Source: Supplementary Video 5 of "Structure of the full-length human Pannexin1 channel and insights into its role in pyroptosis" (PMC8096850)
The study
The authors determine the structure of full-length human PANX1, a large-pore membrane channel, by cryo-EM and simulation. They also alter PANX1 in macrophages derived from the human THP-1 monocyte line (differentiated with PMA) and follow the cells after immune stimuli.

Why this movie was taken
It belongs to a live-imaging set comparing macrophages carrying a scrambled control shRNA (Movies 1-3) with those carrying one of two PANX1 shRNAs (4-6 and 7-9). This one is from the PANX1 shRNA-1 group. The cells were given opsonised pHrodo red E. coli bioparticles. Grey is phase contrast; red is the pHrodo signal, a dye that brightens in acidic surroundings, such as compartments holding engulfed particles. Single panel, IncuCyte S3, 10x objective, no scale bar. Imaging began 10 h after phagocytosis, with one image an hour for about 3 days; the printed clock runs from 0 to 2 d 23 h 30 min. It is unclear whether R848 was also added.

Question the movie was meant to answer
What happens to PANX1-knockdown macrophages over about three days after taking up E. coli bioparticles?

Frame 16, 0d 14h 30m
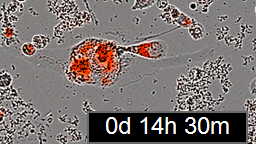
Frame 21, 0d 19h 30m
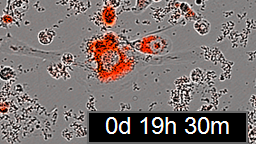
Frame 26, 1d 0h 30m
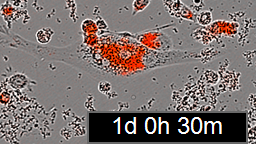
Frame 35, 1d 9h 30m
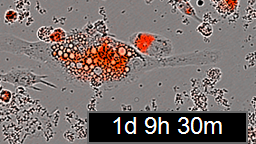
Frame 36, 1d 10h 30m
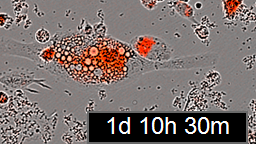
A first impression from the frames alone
Vacuoles appear unlabelled and gain pHrodo signal only later. Seen: at 0d 21h30m the first round vacuoles on the flank lack signal, and at 0d 23h30m to 1d 1h30m the rows of small phase-bright vesicles at the margin are mostly unlabelled. Over the next hours they enlarge and spread, and by 1d 7h30m to 1d 9h30m most carry an even, paler signal while the granular dense cargo shrinks. Inference: if these were only swelling phagolysosomes, they should be labelled from the start. The order fits unlabelled compartments (macropinosomes, endosomes or lipid droplets) that later receive dye by fusing with acidic cargo compartments or by dye partitioning. An even lumen signal would also suggest dye freed from particles, so partial digestion. Caveat: phase brightness and pHrodo are blended, so a weak early signal could be masked.

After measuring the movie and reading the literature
One clear vacuole in a macrophage colours late
In macrophages with reduced PANX1 that had eaten dyed bacterial particles, one vacuole that could be followed stayed nearly clear for about nine hours and then turned pink as it enlarged, while in the movie first flagged the early rim held a mix of clear and coloured spots, so late colouring happens to some vacuoles but is not shown to be the rule.

The decisive tests (raw pHrodo channel, fluid-phase tracer, LAMP1) are not available, and the mechanism is therefore untested. What can be checked is the colour of vacuoles in an hourly composite.

The first reader's opening example fails. The two clear round bodies on the flank at 21 h 30 min were followed to frame 43 and stayed at or near the unlabelled level (0.03-0.15, the smaller creeping upward) among vesicles reading 0.22-0.47. They may be nuclei.

The rim is more favourable. In frames 25-27, 45% of 55 bright peaks were at or below 0.1, against about 10% of 97 in frames 33-39. But 55% were already coloured, the zones were drawn by eye, the peaks are not independent, and some may be granules. An automatic rim mask found 14 of 16 early peaks coloured, though it requires local label. One tentative flank track lost rather than gained colour. Whole-cell counts (94-98% coloured) include dense cargo and cannot settle when vacuoles become coloured.

The clearest case is one vacuole in Movie 6. It stayed at 0.03-0.09 in all ten frames 40-49, then read 0.11, 0.29 and 0.28 while its bright area went 16, 25, 32 pixels. That pattern would fit fusion with a coloured compartment. Against this, its surroundings also reddened (0.29 to 0.55), its area measured 20 pixels at frame 53, the cell was rounding beside another, and the clear neighbour sits in a less red area. White phase can hide weak label, though not strong label.

It is a single event, in 1 of 5 other movies opened. In Movie 4 vacuoles are orange when first resolved; Movie 7 shows none by eye; Movie 8 is inconclusive. The scrambled-control cell in Movie 1 collapsed by frame 16 without vacuoles, so nothing here ties the order to PANX1.

My reading, at about even odds, is a mixed origin: some vacuoles are cargo-bearing phagolysosomes from the time they can be resolved, others start without visible label and some gain it later. The main rival is that all carry cargo and the clear ones hold too little dye to show.

The source paper reports growing vacuoles in its movie captions and plots total pHrodo and cell size in Fig. S10, but I found nothing on label in individual vacuoles. Macropinosome-phagosome fusion and lysosome coalescence are known, so this is at most a late example of known behaviour.

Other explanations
(a) All vacuoles are phagolysosomes, and the clear ones carry weak label hidden by white phase or below detection: 0.3. For: weakly labelled bright pixels can be nearly white (8-17%); the Movie 6 vacuole changes colour as it enlarges, when phase white may fall; whole-cell peaks mostly coloured. Against: strongly labelled areas never near-white; 10 of 10 frames near control in Movie 6 although its ring reads 0.29-0.52.
(b) Most or all vacuoles begin clear and are filled later, the first reader's reading: 0.12. For: rim shift in a check. Against: 55% of early rim peaks already coloured; Movie 4; flagship discs never coloured.
(c) Colour comes from labelled material above or below: 0.05 as a general account, higher for the single Movie 6 event, where the cell rounds beside another at frames 49-52 and ring redness rises. Against as a general account: grey discs stay at or near control among coloured vesicles; blur around one labelled cell fades to 0.07-0.08 in 3 px.
(d) Lipid droplets taking up dye: 0.03. No lipid stain; nothing speaks for it beyond phase brightness.
Grey discs: nuclei or inert vacuoles, undecided.

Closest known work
Nearest opened: PMC13143211 (passages): dextran-labelled macropinosomes cluster on and fuse with phagosomes in Dictyostelium, PIKfyve-dependent. Same: fluid compartments merging with cargo compartments. Differs: organism, minutes after uptake rather than a day or more, dye followed the other way, no PANX1. What is left as new: a single late colour change in a vacuole of a PANX1-knockdown THP-1 macrophage.
PMC8610251 (passages opened): lysosomes coalesce and enlarge in preloaded RAW cells when PIKfyve is inhibited; all preloaded, no particle cargo.
PMC9203271 (passages opened): ASOR/TMEM206 and TPC ion channels govern macropinosome shrinkage in macrophages; no cargo transfer, no PANX1.
PMC11171791 (not opened, abstract): PIKfyve-deficient zebrafish macrophages with giant vacuoles.
PMC8863609 (not opened, abstract): pannexin-1 in P2X7-triggered lysosomal leakage.

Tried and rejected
R-G difference map: distorted by phase brightness and red clipping, replaced by (R-G)/R with debris controls. Whole-cell peak percentages: no longer used as evidence that vacuoles start coloured, because dense cargo is included. 'Left 30%' comparison: flat in time but mixed with cargo. First flank track in the main movie (frames 28-39): snapped to different bright spots; read 0.22 falling to 0.12, then 0.30 at frame 39, identity unsure. First Movie 6 track mis-picked frames 39, 41, 45, corrected in a check except for frame 39. Movie 8 rim values confounded by cell-edge halo. Other bright peaks in the Movie 6 cell: 0-4 of 9-23 per frame at or below control, so clear ones were a minority there, cargo peaks included. Search for PANX1 and macrophage vacuoles: no match in the results returned.

